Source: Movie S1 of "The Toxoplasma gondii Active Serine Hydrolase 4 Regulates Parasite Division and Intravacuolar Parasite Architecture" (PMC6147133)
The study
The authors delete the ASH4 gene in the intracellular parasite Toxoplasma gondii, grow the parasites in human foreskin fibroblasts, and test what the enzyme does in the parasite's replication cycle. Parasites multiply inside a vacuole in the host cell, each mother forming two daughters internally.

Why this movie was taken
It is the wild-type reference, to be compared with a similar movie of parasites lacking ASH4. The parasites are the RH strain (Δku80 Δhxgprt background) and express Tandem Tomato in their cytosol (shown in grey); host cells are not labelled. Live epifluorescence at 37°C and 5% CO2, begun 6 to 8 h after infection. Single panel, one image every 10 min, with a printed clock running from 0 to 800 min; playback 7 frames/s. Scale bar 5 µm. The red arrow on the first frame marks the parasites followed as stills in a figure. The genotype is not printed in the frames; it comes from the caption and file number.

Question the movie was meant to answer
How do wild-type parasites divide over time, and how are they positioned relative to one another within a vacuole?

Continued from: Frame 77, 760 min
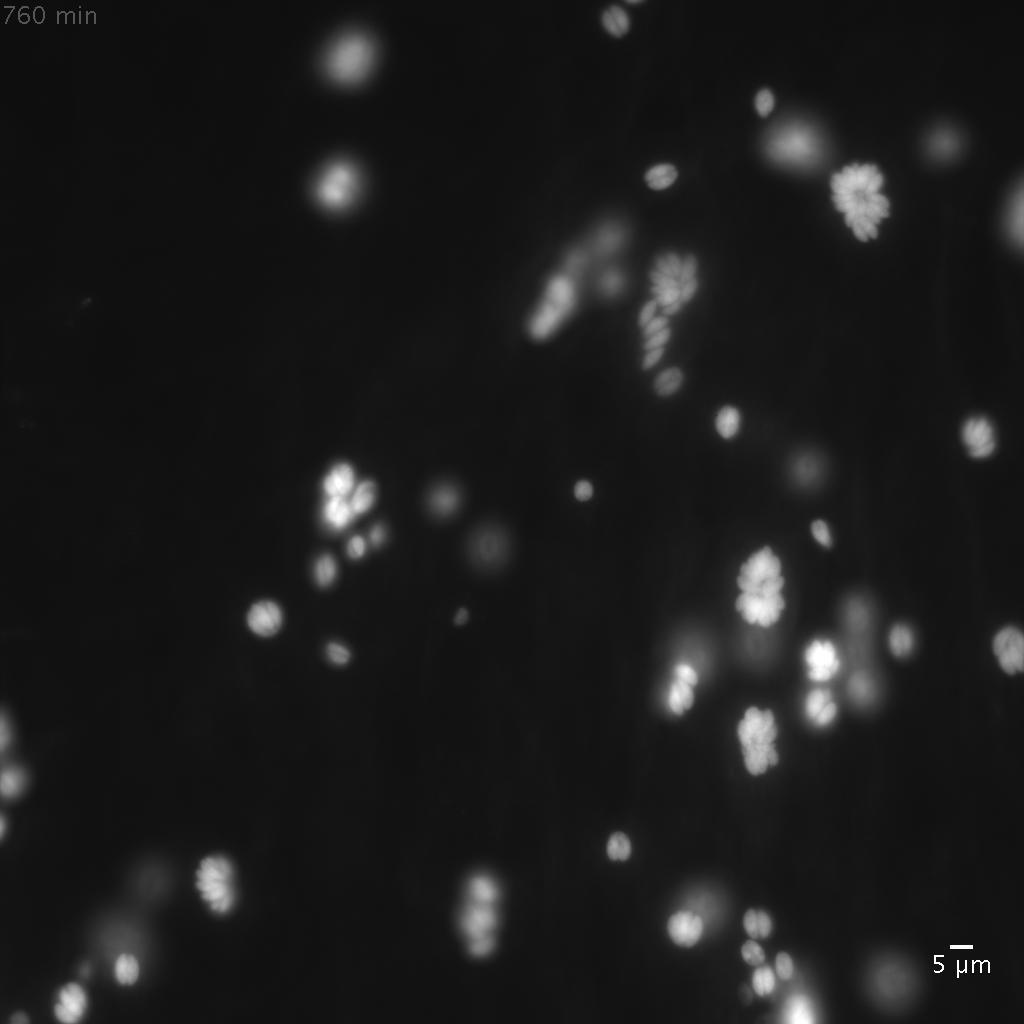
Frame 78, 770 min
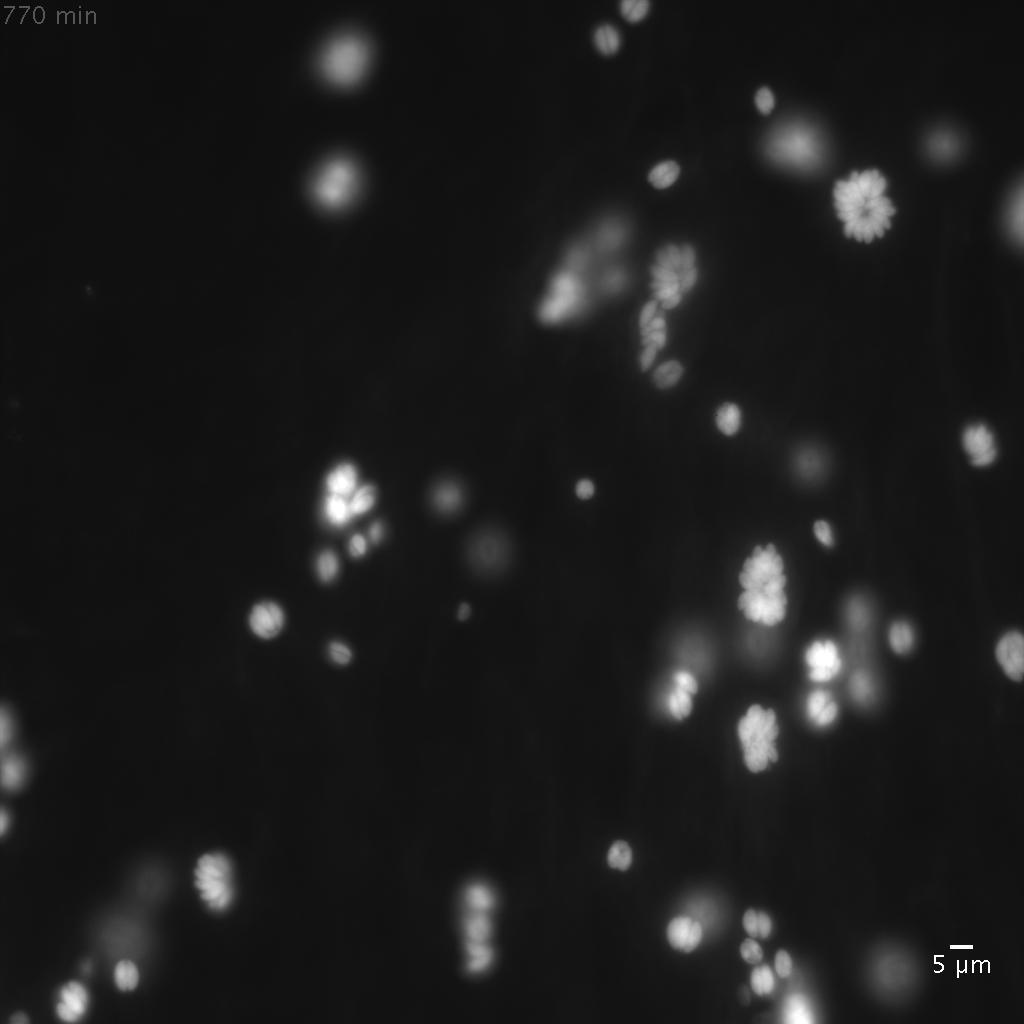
The parasites near the upper edge complete their rosette: the lower lobes that projected as a point at 760 min draw in within 10 min, leaving a nearly closed ring of roughly 14 to 16 slim parasites around a dark centre. Sisters pivoting about joined basal ends would produce this. The count suits a 16-parasite vacuole and strengthens the case for eight mothers dividing around 710 min; this last step looks like re-packing, not another division.

The upper neighbouring group keeps its fan, while the lower group's oblique stack of four tightens into a staggered, overlapping bundle without a countable gain. The two-part cluster below and to the right shows sharper finger-like tips at its upper end, probably through a slight turn, because it divided only about 150 min earlier. The parasites remain cohesive, with no sign of egress.

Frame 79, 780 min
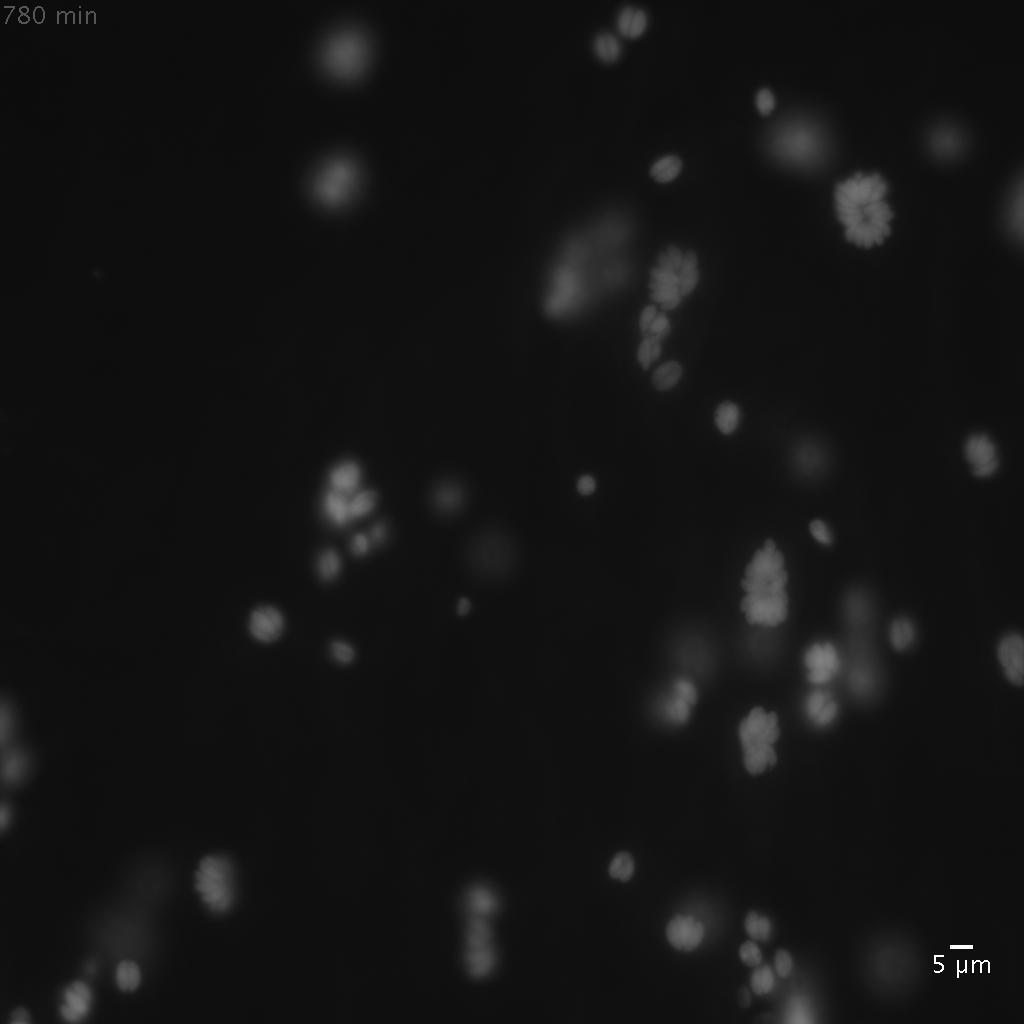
The parasites re-pack within intact vacuoles, with no new doubling I can count. The lower of the two neighbouring groups changes most: its staggered bundle of four resolves into two cleft pairs lying end to end, still touching. Four sisters swinging into two pairs explains this without a new division, and the pairing may reflect closer links between the two daughters of each mother, though this marker cannot show those links. The upper group's fan has a more notched outline, but only about 180 min after its last probable emergence, spreading or tilting is likelier than another round.

The rosette near the upper edge keeps its dark centre and radial order, so that arrangement outlasts the folding that produced it. In the large cluster below and to the right, the upper fingers draw into a taper with one parasite at the tip, so their earlier sharpening was probably turning.

All vacuoles and the background dim together, which points to illumination or exposure, not Tomato loss or parasite lysis.

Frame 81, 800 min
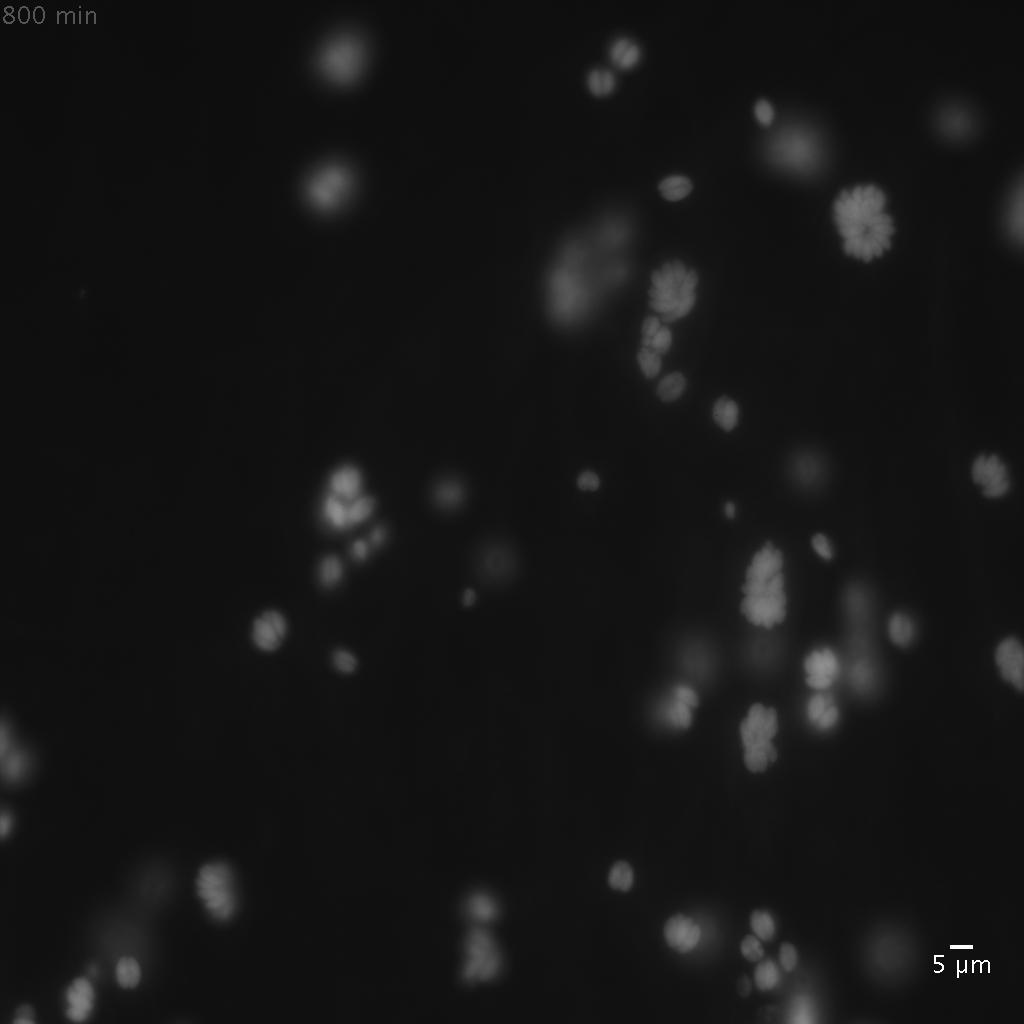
The parasites that can be followed end the series still clustered inside their vacuoles, about 19 to 21 h after infection, with no securely countable doubling in these 20 min. The rosette near the upper edge holds its radial order around a dark centre. The upper neighbouring group rounds up into a fuller fan of slim parasites, perhaps more than eight; at only about 220 min since its last emergence, spreading is likelier than a new round. The lower group's two pairs shift and overlap, still touching.

The far-right vacuole shows clear petals again, supporting several parasites inside. A small round vacuole, almost unchanged in size for most of the series, widens and gains a notch at 800 min, either a pair separating or one turning. A small isolated body, absent at 780 min, appears blurred at 790 min and sharpens by 800 min. No neighbouring cluster visibly loses a member, so it probably moved in from another depth, but its origin is not shown.

Pairs and a large rosette coexist, and the cleft pair below the large cluster is still one pair, so growth differs widely between vacuoles while sisters within each stay together.

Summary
Toxoplasma tachyzoites multiply inside host-derived vacuoles, which the fibroblasts move around. In other work, two daughters form within each mother, and sisters stay joined basally by a residual body. Cytosolic Tandem Tomato shows parasite outlines, not daughter assembly or those joints.

At 0 min, vacuoles hold single crescents, pairs and lobed clusters. The upper arrowed group goes from two parasites to four at about 230 min and to about eight at 580 to 590 min, a cycle of roughly 350 min, close to 6 h. Its neighbour goes from two to about four near 380 min. The two-part cluster probably doubles near 240 min and again, from about 8 to 16, at 610 to 620 min. A lower-left vacuole goes from four to about eight at 690 to 700 min, and the upper-edge cluster from about 8 to about 16 at 710 min, then opens into a rosette. Most single crescents become pairs between about 300 and 610 min. Between divisions, parasites fan, fold and pivot. No egress is seen in the vacuoles that can be followed.

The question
The movie largely answers this. Wild-type parasites increase by doublings that take about 10 to 20 min for all sisters in a vacuole but fall at different times in different vacuoles; the best cases are the upper arrowed group at 220 and 230, then 570 and 590 min, and the upper-edge cluster at 700 and 710 min. Emergence is inferred from plump bodies being replaced by about twice as many slim ones; overlap makes the higher counts approximate.

Sisters stay in contact, first as pairs with one cleft, then as stacks or fans, and in places as radial rosettes, best seen at 770 and 800 min. This fits basal tethering but does not show it. Synchrony and rosettes need not go together: in other work, parasites lacking the actin regulator CAP lost rosettes while synchrony was largely kept (PMC6785269). The effect of losing ASH4 needs the mutant movies.

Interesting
1. The two arrowed vacuoles touch, yet divide about 150 min apart, and the lower one's four parasites do not visibly divide again in over 400 min, while its neighbour's cycle took 350. Each vacuole probably times its own cycle. I am confident of the difference, less of its cause. Host membrane labelling plus a daughter-cytoskeleton marker such as IMC1 would test it.

2. Within a vacuole, emergence is slightly staggered: at the lower left one pair splits about 10 min before the other, and the upper arrowed group's lowest parasite splits last. Sisters may share a timing signal imperfectly, or one may simply be harder to see. In other work, vacuole mates mostly differ only slightly in when they start or end DNA replication (PMC12345243). Faster imaging with FRAP between sisters would test whether the connected ones are the most synchronous.

3. Some lineages barely expand: the cleft pair below the large cluster is still one pair of similar size after 800 min. It could be damaged, starved by its host cell or an early bradyzoite. I am fairly sure it does not divide, not why. Nuclear and bradyzoite markers would separate these.

